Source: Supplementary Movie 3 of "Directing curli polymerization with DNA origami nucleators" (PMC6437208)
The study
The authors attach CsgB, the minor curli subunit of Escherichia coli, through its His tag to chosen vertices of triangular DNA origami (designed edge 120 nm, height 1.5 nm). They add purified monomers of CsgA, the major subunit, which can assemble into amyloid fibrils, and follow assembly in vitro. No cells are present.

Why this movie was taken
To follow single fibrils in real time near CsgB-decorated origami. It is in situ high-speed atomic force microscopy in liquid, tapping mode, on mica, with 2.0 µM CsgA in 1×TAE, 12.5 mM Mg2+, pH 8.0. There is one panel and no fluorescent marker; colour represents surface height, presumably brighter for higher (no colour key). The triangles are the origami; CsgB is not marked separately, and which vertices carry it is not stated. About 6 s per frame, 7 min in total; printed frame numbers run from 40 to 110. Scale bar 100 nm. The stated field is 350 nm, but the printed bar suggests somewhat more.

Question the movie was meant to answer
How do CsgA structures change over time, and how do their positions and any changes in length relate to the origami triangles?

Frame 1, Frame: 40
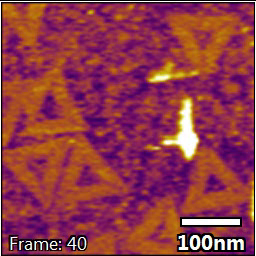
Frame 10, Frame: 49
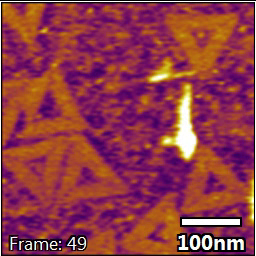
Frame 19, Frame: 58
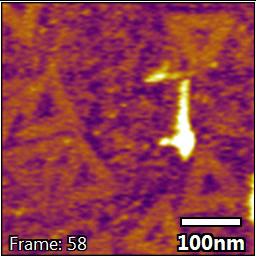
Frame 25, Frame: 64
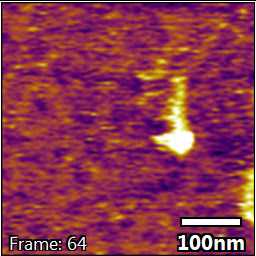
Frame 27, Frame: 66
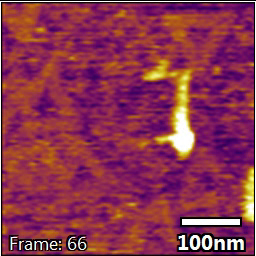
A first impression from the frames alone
The two ends take turns: one end grows and shuts off, then the opposite end starts. Seen: the end facing the upper triangle steps forward until about clock 63, then shows no clear step. The opposite end is static until about clock 76, then grows in bursts to clock 110. The two active periods do not overlap. Known: single CsgA fibrils grow in bursts with pauses and have a fast and a slow end. A fixed rate difference does not explain why the second end was silent while the first was active, nor why it later sped up. Inference: oppositely oriented filaments in a bundle may take over one after another, the second end may have had to be uncapped, or the order may be chance with only a few bursts.

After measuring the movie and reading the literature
Fibril ends grow one after the other
One end of a bacterial amyloid structure grew in jumps until it met a neighbouring fibril at a DNA triangle's corner, and about a minute later the quiet opposite end grew until it met another triangle, but this order is no more than chance would often give and nothing shows that one end controlled the other.

The described sequence is real in this one structure, but coupling between its ends is not supported.

Measured from the bulb, the upper arm grew from about 73 to 93 nm at clock 45, to 101 nm at 52 and to about 113 nm by 66, then barely changed. The lower arm stayed near 30 nm until 76, reached 49 nm by 81, nearly paused until 96, and reached 100 nm at 110. Drift is removed; the third upper step is blurred by noisy scans.

The wide-field Movie 5 is the same recording and runs to clock 165. The lower end stops at about 112-115 on the apex of the bottom triangle, and the upper end stays at the crossbar beside the upper triangle. There was a single hand-over, with no return.

Both ends of this structure stop in visible contact with something (2 of 2). That does not show contact caused the stop: 5 other ends in the field also finished still with no clear contact. Obstacle blocking is therefore plausible, not demonstrated, and no test of it is possible here.

Is the timing special? Shifting one end's growth windows against the other yields no overlap in 20% of shifts for Movie 3's span and 52% for the longer record. The burst order has probability 0.03-0.05, before allowing for choosing this case after viewing. A silent end that later grows is common: 3 of 8 ends on four fibrils present throughout did so after longer silences. Against this reading, the lower end's 3.6 min silence is longer than the paper's mean pause, and the two ends' bursts avoided each other in 3 of 4 structures with two growing ends (main, C, one in Movie 2). For C, 47% of shifts do the same; the fourth, in Movie 2, overlaps. The sample is too small to exclude weak coupling.

The best account is independent stop-and-go growth at two ends. A new filament emerging from the saturated bulb could instead explain the lower arm, and these images cannot decide.

The source paper already reports growth at both ends, pauses and termination at vertices, and its reviewer raised stopping on collision. Its Fig. 2 and Supplementary Fig. 25 add no paired-end timing. The nearest opened study, on RolA, plots both ends repeatedly growing and stopping and excludes blocked fibrils. What remains new is the timing in one structure. A real test needs many isolated fibrils with both ends free, and one end blocked deliberately.

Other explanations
1. The lower arm is a new or second filament leaving the bulb (about 10%). For: composite structure with a side arm; the new arm is narrower and bends. Against: no separate nucleation resolved; height is saturated. Untested.
2. True coupling, one end's stop releasing the other (about 4%). For: order, 1 min gap, and non-overlap in 3 of 4 structures. Against: 1 of 4 overlaps (Movie 2), no reciprocal switch in the main structure, timing within chance.
3. Monomer competition between ends (about 1%). Against: ends are only 100 nm or more apart, and other fibrils grow meanwhile (inference; not measured).
4. Scan artefact or tip-triggered growth (small). Disturbed scans at 64-66, 79-80, 86; steps at 45, 52, 76-77 and 97 fall outside them and persist. The third upper step is not cleared.
5. Drift: excluded by bulb-referenced lengths.

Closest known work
Nearest opened: PMC12912973 (RolA, HS-AFM). Same: both ends repeatedly grow and pause; fast and slow ends; fibrils with one end blocked by a neighbour are excluded; it cites CsgA as highly polarised. Different: other protein, no hand-over claim in passages read.
PMC6437208 (source; opened): same protein, growth at both ends, pauses, termination at vertices; does not give both ends' timing for this structure in what I read.
PMC7352471 (opened): fast and slow ends, pause/growth switching in amyloid-beta and amylin.
PMC8187732 (abstract only): PrPC blocks the fast-growing amyloid-beta end.
Sleutel et al. 2017: searched twice, not available; known only through citations.
Left as new: only the paired timing of this one structure, with no demonstrated mechanism.

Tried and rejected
Drift (rejected). Scan disturbance as trigger (rejected for most steps). Movie 5 as replicate (rejected, same recording). Repeated alternation (rejected by Movie 5 to clock 165). My earlier claim that obstacles explain each stop: narrowed, because 5 other ends also stop without clear contact. Automatic tracks of A, B, H, J and E's late frames are unreliable (brightness threshold, spurious starts) and were not counted; fibril I's lower end was still growing late (+23 nm) and was not counted as stopped. Sleutel et al. 2017 not obtainable.

